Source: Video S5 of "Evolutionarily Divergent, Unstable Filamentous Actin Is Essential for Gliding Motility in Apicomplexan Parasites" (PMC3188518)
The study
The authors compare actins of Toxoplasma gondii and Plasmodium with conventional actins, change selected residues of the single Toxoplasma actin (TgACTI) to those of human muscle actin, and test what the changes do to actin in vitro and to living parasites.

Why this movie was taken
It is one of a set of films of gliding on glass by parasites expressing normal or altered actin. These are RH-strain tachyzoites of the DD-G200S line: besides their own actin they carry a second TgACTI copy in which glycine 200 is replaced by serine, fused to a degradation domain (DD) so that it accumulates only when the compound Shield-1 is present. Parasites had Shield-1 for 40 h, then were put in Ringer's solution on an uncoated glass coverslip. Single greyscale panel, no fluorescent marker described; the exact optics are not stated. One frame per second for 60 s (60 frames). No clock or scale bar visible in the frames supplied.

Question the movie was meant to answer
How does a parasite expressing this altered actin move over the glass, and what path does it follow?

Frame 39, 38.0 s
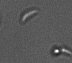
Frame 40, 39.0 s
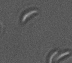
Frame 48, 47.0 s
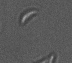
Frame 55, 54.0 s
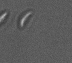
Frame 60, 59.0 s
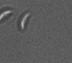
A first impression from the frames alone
Backward slide along the cell's own curve, followed by a forward release. Seen, from the notes and the frames at 48, 50, 52-54 s: a small advance at 49 s is undone by 50 s. Both tips move back about 15% of a body length and the axis turns back about 10°. The ground is regained by 53 s and a larger forward step follows. The axis rotation means the whole field did not simply shift. Inference: either elastic recoil against an adhesion that releases late, or a short reversal of actin-driven traction. The second would fit work in which stabilised parasite actin favours back-and-forth gliding (PMC11631758).

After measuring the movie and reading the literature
Stalled parasite slides backward along its own curve
In three films, each of one stalled Toxoplasma parasite carrying an over-stable actin, the parasite briefly slid backward along its curved track, but in two of them the surrounding liquid was flowing the same way, so the films cannot show that the altered actin caused it.

A circling Toxoplasma tachyzoite slides over glass along an arc set by its own curved body. The parasite filmed here carries an actin altered to make steadier filaments; it glides, then nearly stops at about 38 s. The first reader saw it nudge forward at 49 s and slide back at 50 s. The pixels confirm this: forward 1.1-1.6 pixels, then back 2.2-2.5 pixels with a 9-10 degree turn, about a seventh of the body. Scatter at rest is 0.21 pixel, and nine settings agree. It moves as a rigid crescent around nearly the same centre as in its later forward jump, so it is a slide along its arc, not a stage bump.

Each of the three circling parasites with this actin slides back by at least one pixel once (3 of 3 cells; 3 events in about 177 steps): Video S3 at frame 47, Video S4 at frame 49 with about 15 degrees of turn. The one circling wild-type cell does not in 59 steps, but it hardly pauses; the difference is not significant (p = 0.42 on all steps, 0.70 on slow steps). A paused wild-type cell in the helical film also rocks back 11 degrees, with little sliding. Specificity to the altered actin is therefore not shown.

The most important evidence against an internal cause is liquid flow. Faint floating particles drift up the image just before the slides in this movie and in S4, and both cells then slide that way. In this movie the cell also advances less when heading against that drift, though heading and time are confounded. Flow is not the whole answer: the S4 cell held for three seconds before slipping, and S3 shows no flow and the opposite dependence on heading. In S3 a neighbour sits just ahead of the tip. No event is free of a nearby cell or object.

The best reading is passive slipping of a weakly driven cell, with flow as a likely load (about 60%). A short motor reversal remains possible (about 25%): S3 and S4 also show smaller to-and-fro moves. Landings near earlier positions suggest a lasting attachment, but only weakly. One frame per second cannot tell these apart; force, grip and actin were not seen.

The paper reports stalls, incomplete and off-track circles, and average speeds, using time-collapsed images; I found no backward slide in it. Back-and-forth gliding with stabilised actin is known, and backward sliding after a sudden advance is known in another mutant. This is a small new case of a known kind. Still liquid, more wild-type cells matched for paused time, and faster imaging would decide.

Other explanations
(B) Brief motor-driven reversal from bidirectional actin flow, about 25%. For: the residue change stabilises filaments; PMC11631758 links lower turnover to bidirectional gliding; S3 and S4 also show smaller to-and-fro moves (S3 frames 31, 32, 36 at -0.6 to -0.8 px and 48 at -0.7; S4 frame 38 at -1.0/-0.7 and 43 at -0.6/-0.5); S3 has no visible flow; back speeds (1.8-3.3 px/s) lie within forward speeds. Against: no actin marker, no sustained reverse run, co-directed flow in 2 of 3.
(C) Push or obstruction by neighbours or objects, about 12%. In S3 another cell lies just ahead of the leading tip throughout frames 44-50; in main one appears at the left edge at frames 50-52; in S4 the leading tip is close to a fixed bright object. So none of the three events is free of a nearby body. Against: in main, edge signal barely tracks step size (r 0.22).
(D) Stage, registration or frame-order artefact, under 3%: rotation; in S4 the fixed spot moves about 0.1 px while the cell moves 3.3 px.
(E) Ordinary behaviour of any paused tachyzoite: cannot be excluded and compatible with the above. S1 has only 14 slow steps; the paused wild-type S2 cell rocks back 11 deg against a spot fixed to about 0.2 px.

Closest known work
Nearest opened: PMC11631758, back-and-forth 'patch/pendulum' gliding, with cited cases in ADF-knockout Toxoplasma, actin-stabilising drugs and Plasmodium TRAP or actin mutants; low jasplakinolide raises bidirectional gliding. Same: tachyzoite, stabilised actin, reversal. Differs: whole gliding bouts under drug or other mutations, not 1-3 px slips inside a stall.
Also opened: PMC9436145, Pcr2 knockout: sudden forward movement then 'long pauses or backward sliding' in egress. Same sequence; different gene and setting. PMC3954763, MyoA knockout, stop-and-go host entry; no reversal in the passage seen. PMC9839348, 2D tachyzoite sliding over a fixed attachment site; no recoil in passages seen. PMC12884444 and PMC5242020: no back-slide in passages seen.
PMC3078074, which I believed to be the ADF-knockout paper, was not available.
Left as new: only that such short slides occur in three films of one actin-point-mutant line.

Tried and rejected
Stage shift; segmentation noise (nine settings); duplicate or swapped frames. Discarded apparent reversals: main frames 10-11 and S4 frames 14-15 (overlap with a neighbour), S4 frames 58-60 (shape change beside the object), S3 frame 45 (-0.1 vs -0.6 px, methods disagree, neighbour close). A small back-step at main frame 2 (-0.6/-0.4 px, -4 deg) is below the 1-px limit. Mutant specificity rejected as untested. My earlier claim that S4 has no flow rival was wrong: the floating particle moves with the later slide. Return to a fixed anchor: weak, no null available. Targeted literature searches for stick-slip or recoil found nothing closer in the open collection.

